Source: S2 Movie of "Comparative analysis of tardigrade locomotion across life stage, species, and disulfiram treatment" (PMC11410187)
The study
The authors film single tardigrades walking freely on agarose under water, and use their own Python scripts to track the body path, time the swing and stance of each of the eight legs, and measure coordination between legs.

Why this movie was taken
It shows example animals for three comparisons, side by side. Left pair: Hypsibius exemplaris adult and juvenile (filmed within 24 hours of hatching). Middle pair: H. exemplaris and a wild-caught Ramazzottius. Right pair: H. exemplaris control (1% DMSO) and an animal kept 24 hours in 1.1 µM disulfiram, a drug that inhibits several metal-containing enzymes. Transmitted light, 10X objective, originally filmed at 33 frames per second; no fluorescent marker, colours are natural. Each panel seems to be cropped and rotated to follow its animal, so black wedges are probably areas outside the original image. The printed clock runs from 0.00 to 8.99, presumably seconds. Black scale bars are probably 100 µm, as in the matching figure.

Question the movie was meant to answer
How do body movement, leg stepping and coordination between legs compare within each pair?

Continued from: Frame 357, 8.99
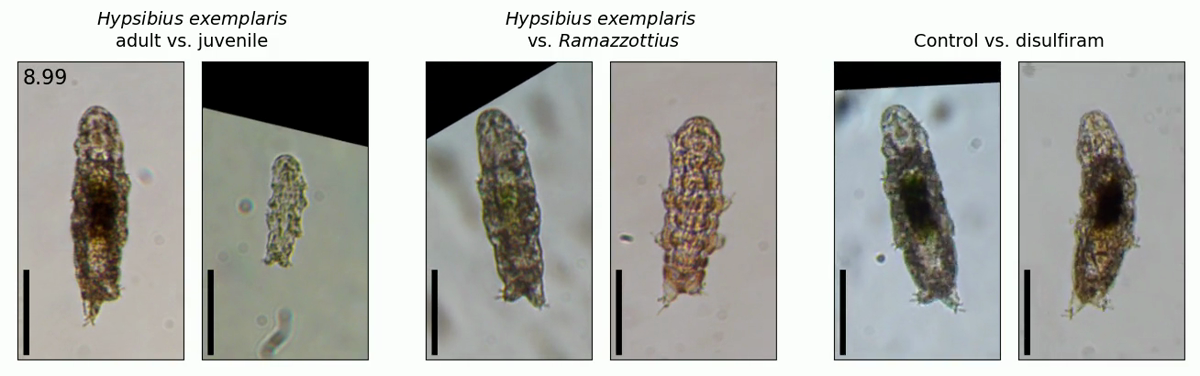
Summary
Tardigrades walk by letting clawed, soft legs take turns holding the agarose while the body moves over them. In the control (0.40–1.28), planted claws slip back with nearby debris. Neighbouring legs swing at different times, one for about 0.2 s, and stance lasts longer. The rear legs alternate as stretchy anchors: a free foot spreads its claws by 0.85, before its stretched partner draws in by about 1.03. The other animals also exchange or reposition their rear feet.

Turns start at the front. Trunk muscles probably shorten along one flank, and the rear realigns later. *Ramazzottius* bends at 2.19, 4.01, 5.38 and 7.78–8.72, the adult at 4.3–5.2, the control briefly near 6.75, and the juvenile at 7.60–8.11. The middle *H. exemplaris* passes its bend to the other side between 8.51 and 8.84. Two animals stop while turning: the adult nearly halts at about 5.1–5.4, and the disulfiram animal halts from about 8.5, bends on the spot from 9.3 and creeps forward again only after about 10.2. The first two pairs' late stillness is different; their clips have ended.

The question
The movie answers partly. The adult (about 70 µm/s) and juvenile (about 45 µm/s) both advance at roughly 0.3 body lengths per second, and the juvenile's first and rear legs alternate (6.90–7.60). *H. exemplaris* and *Ramazzottius* share alternating rear legs and front-led turning, but in these clips *Ramazzottius* travels at less than half the speed (about 35 against 75 µm/s), exchanges its rear feet more slowly (roughly 1.1–1.5 s per cycle against 0.7–0.8 s) and turns more. Until 8.5 the control and disulfiram animals match closely: about 45 µm/s, with rear cycles near 0.97 and 0.91 s. The treated animal's long halt has no counterpart in its control, but one stop cannot be assigned to the drug, and it bends and steps again afterwards. With one animal per condition, and most trunk legs hidden beneath the body, the movie cannot establish differences in swing, stance or phase between legs; those need the authors' tracking of many animals.

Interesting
1. The control's stretched rear leg lets go only after its partner has spread its claws (0.85–1.03). In *H. exemplaris*, a neighbour's touch-down is known to make lift-off more likely (PMC8427173). Support from the new foot, or stretch itself, may trigger release, but a central rhythm could give the same order. I am confident of this sequence, not its cause. Softer and stiffer gels, or silencing leg sensory neurons, would test it.

2. Both halts are accompanied by two spread, planted rear feet (adult 5.1–5.4, disulfiram 9.2–9.8), and the treated animal bends its front with the rear fixed. Suspending rear alternation may let the rear pair serve as a pivot. The sequence is clear, its purpose a guess. Counting halts and turns in many control and treated animals would show whether the drug lengthens them.

3. Turning animals reach outer-flank claws while the trunk bends (juvenile 7.84, middle *H. exemplaris* 8.51 and 8.84). Trunk bending and leg reach may be coordinated, though stretching that flank could simply expose the legs. Confidence is moderate. Tracking all feet from below, with calcium imaging of trunk muscles, could separate these.

4. The juvenile cycles its rear legs in about 0.5–0.7 s, against 0.75–0.8 s for the adult's. Faster stepping could partly offset short legs. Confidence is moderate, from one animal of each age. Measuring the same legs at matched relative speeds through growth would test it.

